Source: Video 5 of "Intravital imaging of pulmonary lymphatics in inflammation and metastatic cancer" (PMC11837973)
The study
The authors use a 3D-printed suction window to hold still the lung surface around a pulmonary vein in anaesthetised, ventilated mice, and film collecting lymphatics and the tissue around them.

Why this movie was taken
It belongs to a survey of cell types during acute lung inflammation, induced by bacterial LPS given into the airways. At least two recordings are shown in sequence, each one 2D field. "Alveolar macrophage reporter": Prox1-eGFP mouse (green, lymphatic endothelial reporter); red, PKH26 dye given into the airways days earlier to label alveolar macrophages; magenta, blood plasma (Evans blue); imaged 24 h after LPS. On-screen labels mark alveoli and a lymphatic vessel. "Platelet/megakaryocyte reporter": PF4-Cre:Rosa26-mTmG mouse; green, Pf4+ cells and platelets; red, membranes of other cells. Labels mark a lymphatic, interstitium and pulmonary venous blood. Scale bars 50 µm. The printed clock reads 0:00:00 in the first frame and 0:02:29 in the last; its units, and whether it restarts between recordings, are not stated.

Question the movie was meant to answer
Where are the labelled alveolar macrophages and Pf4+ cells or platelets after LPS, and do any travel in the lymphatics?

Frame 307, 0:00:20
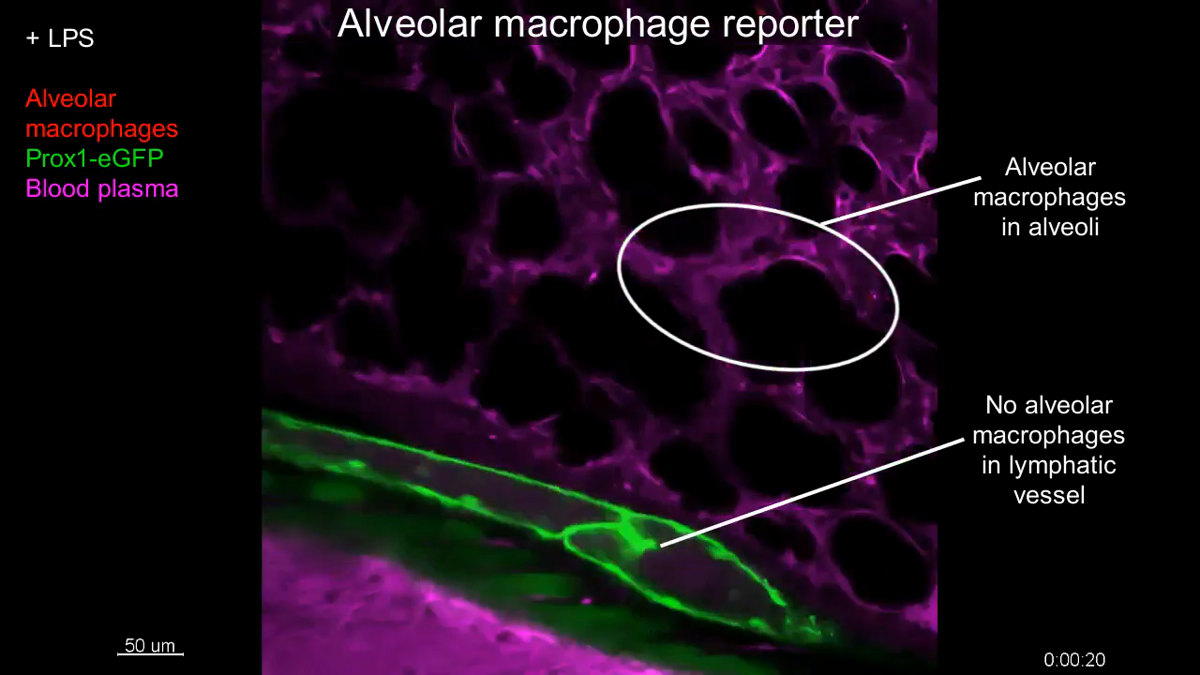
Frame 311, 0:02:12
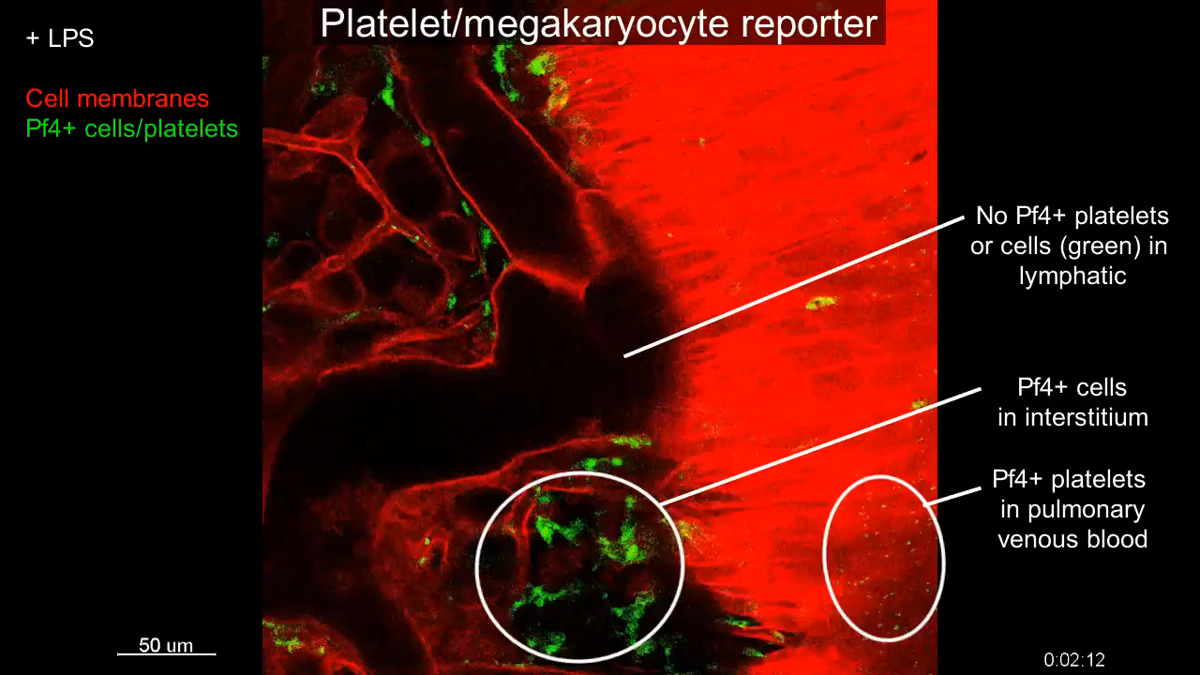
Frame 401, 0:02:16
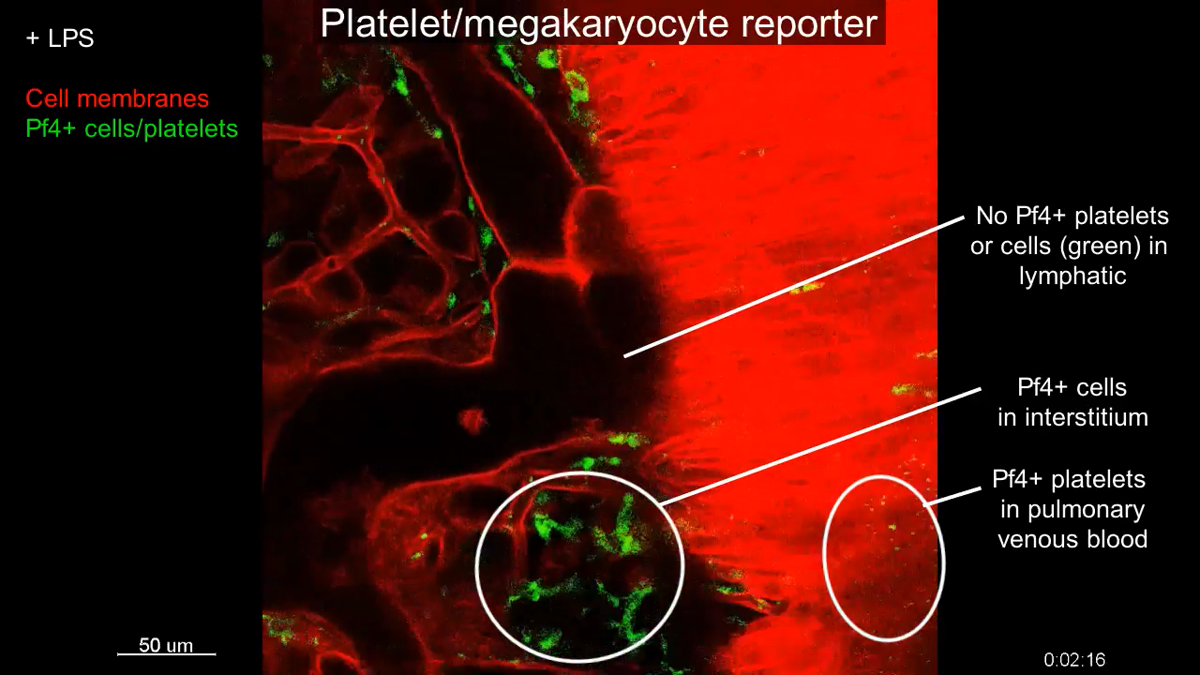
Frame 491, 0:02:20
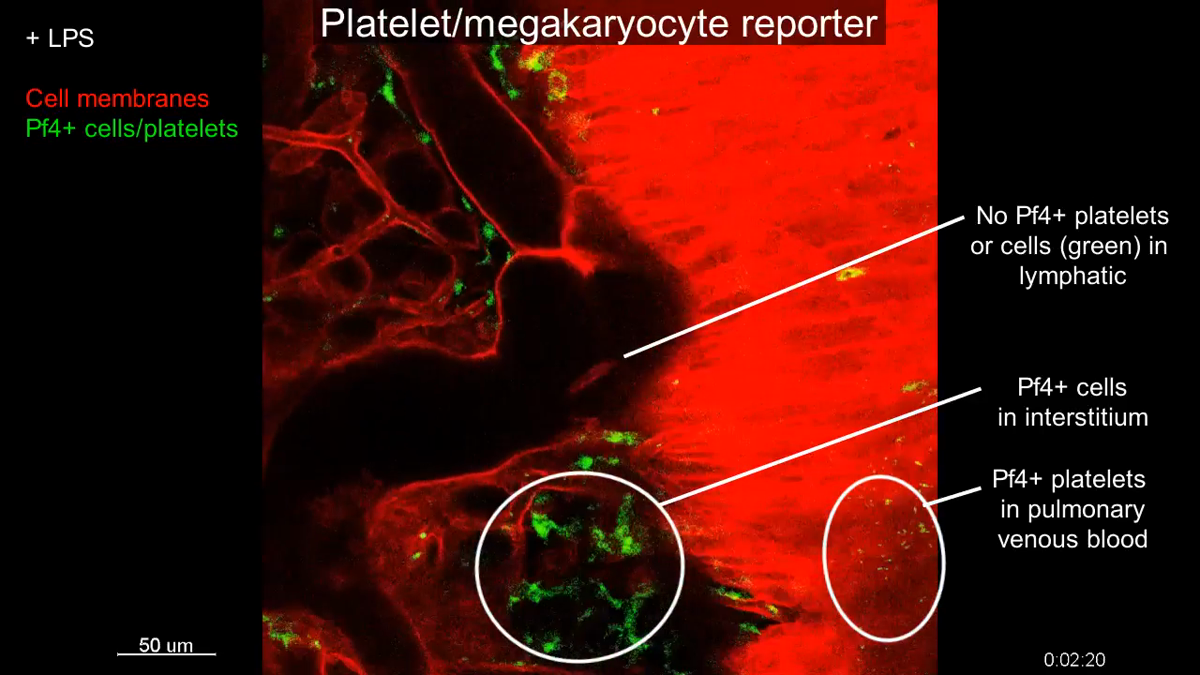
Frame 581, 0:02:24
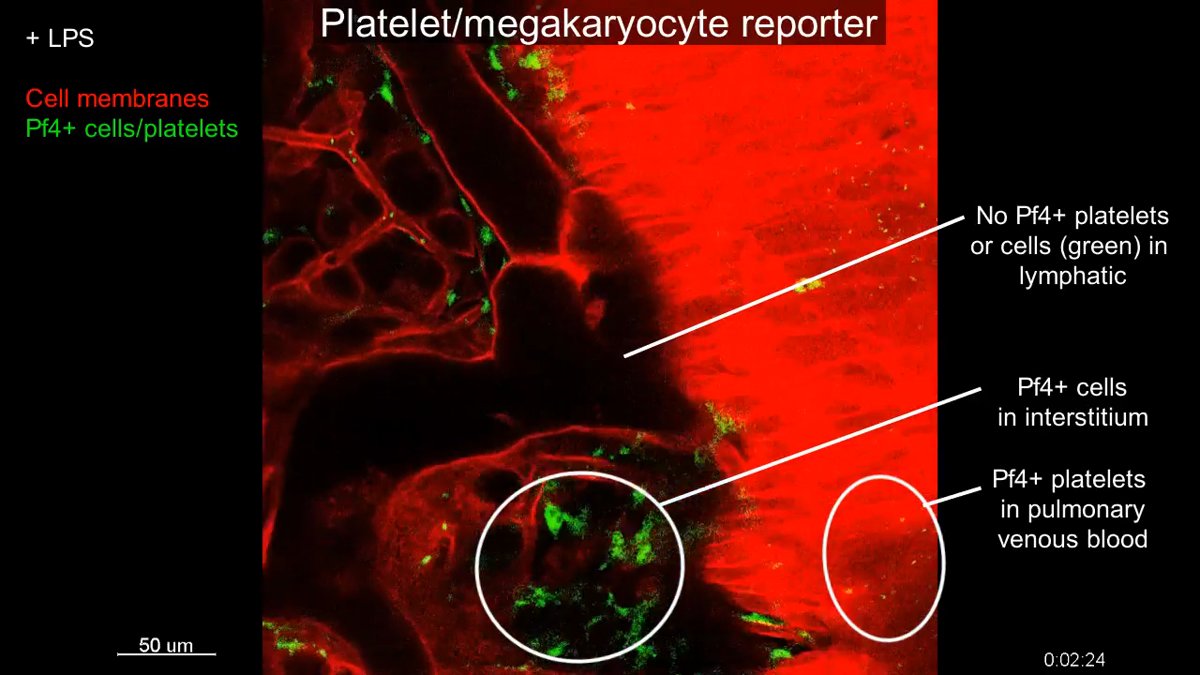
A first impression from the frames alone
Probable leukocytes wait at a valve cycling with the breathing lung and cross when the leaflets form a funnel. At about 0:02:14, 0:02:18 and 0:02:24, tdTomato-bearing, Pf4-negative cells pass from above the leaflets to just beyond them within about half a second. Each is lost or caught at the leaflets while these form a funnel. The first and third hover above joined leaflets for over a second beforehand. The leaflets cycle about 1.8 times per second and do so with no visible cell waiting. A cell can therefore miss several apparent openings before it passes, so an open valve may not be enough: position in the stream or the size of that stroke may also matter. Stepwise release of cells by ventilation is an inference from three events in one plane.

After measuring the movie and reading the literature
Cells rock beside a lung lymph valve
In one inflamed mouse lung, two of three unlabelled cells rocked beside a lymphatic valve for about a second before passing it, but all four cell tracks followed beyond the valve also stalled at some point, so holding and release by the valve is not shown.

What could not be tested comes first. There is no ventilator record, only about four images per breath, and one plane. Whether breathing releases cells, and whether the leaflets really part here, is open. The clip offers three crossings at one valve.

All three crossings are real, by Pf4-negative cells whose green is bleed-through. Two of the three wait, rocking beside the leaflets for about 1.0 and 1.4 seconds; the other advances at successive strokes. The waiting cells sit through two and four sampled funnel episodes. That much supports the first reader: a funnel shape alone does not ensure passage, provided the cells were in line with the opening, which one plane cannot show.

The timing claim fails. A gap of two to four images contains a funnel image 58-88% of the time anyway. Leaflet shape also carries a rhythm at the sampling limit that matches the vein edge; it may be cardiac, as the source suggests for lymph flow after LPS, but it may be aliased, so missed openings cannot be counted exactly.

Is the valve holding the cells? Beyond it, four of four tracks also stall, for 1.3-2.1 seconds. Stalling therefore does not require leaflets, and passive carriage in irregular back-and-forth lymph is my preferred account. Several measurements go against it. Stalled steps are commoner upstream (14 of 22) than beyond (26 of 60), and both waiting cells slow just as they reach the leaflets. In two of two testable crossings a cell further on was advancing, but 21-35% of windows did as well or better, so a flow surge is not shown. Upstream and downstream steps agree only weakly (r=0.60, p=0.066, overlapping pairs), and some neighbouring cells disagree. I put passive carriage near 60% and valve holding near 20%.

The plane moves, since different cells appear on alternate images; some disappearances may be depth. A wholly static valve is less likely because the same alternation is seen in side view in Videos 1 and 2. In Video 2 one cell goes towards a valve, back, through, and back to the tip.

The source reports cycling valves, asynchronous openings after LPS and oscillating tracks (Fig 2); Figs S2, S3 and 3 add leaflet forms and cell counts, not crossings. A published model shows cells reversing and pausing at valves. Only the single-cell waiting at one lung valve remains. Tracer beads, volumes and recorded ventilator and heart signals would decide it.

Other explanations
(1) Valve-related holding with stepwise release. For: 2 of 3 cells pass two and four sampled funnel episodes without crossing; both slow at the leaflets; stalled steps commoner upstream. Against: 4 of 4 tracks stall beyond the valve; cell 2 does not wait; funnel timing is expected by chance; no ventilator trace. About 20%.
(2) Depth shift of a static valve. For: different cells appear on alternate native frames around 503-569, so the plane moves; cells vanish near leaflets; remote tissue predicts funnel frames 77% v 65% baseline, which also fits breathing-locked opening. Against: the same joined/open alternation in side view in Video 1 control, where an open tip gap is seen, and in Videos 1 and 2 after LPS. No gap was resolved in this clip's funnel averages. About 15% as main account; as a contributor to disappearances, likely.
(3) Adhesion or crawling on the leaflet. For: paper reports rolling and adhesion. Against: cells jump tens of pixels between native frames. About 5%.

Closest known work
PMC11837973 (source, opened): same preparation, cycling valves, asynchronous openings after LPS, oscillating leukocyte tracks; differs in not timing single crossings. PMC11141778 (opened, passages): simulated cells in valved lymphatics reverse, pause on a closing valve and deform near valves; differs in being a contraction-driven model, not lung. PMC11430110 and PMC8357335 were seen only in search results. Left as new: a description of 2 of 3 cells sitting through two and four sampled funnel episodes at one lung valve.

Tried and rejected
A flow surge at crossing: not distinguished from other times (21-35% of windows equal or better). Leaflet slope by ridge tracing: followed the valve stem in joined frames, replaced by clustering. Automatic tracking in Video 2: picked up tissue, replaced by eye. Predicting funnel frames from remote tissue: cannot separate opening from plane shift. Frame 601 dropped as an irregular near-duplicate.

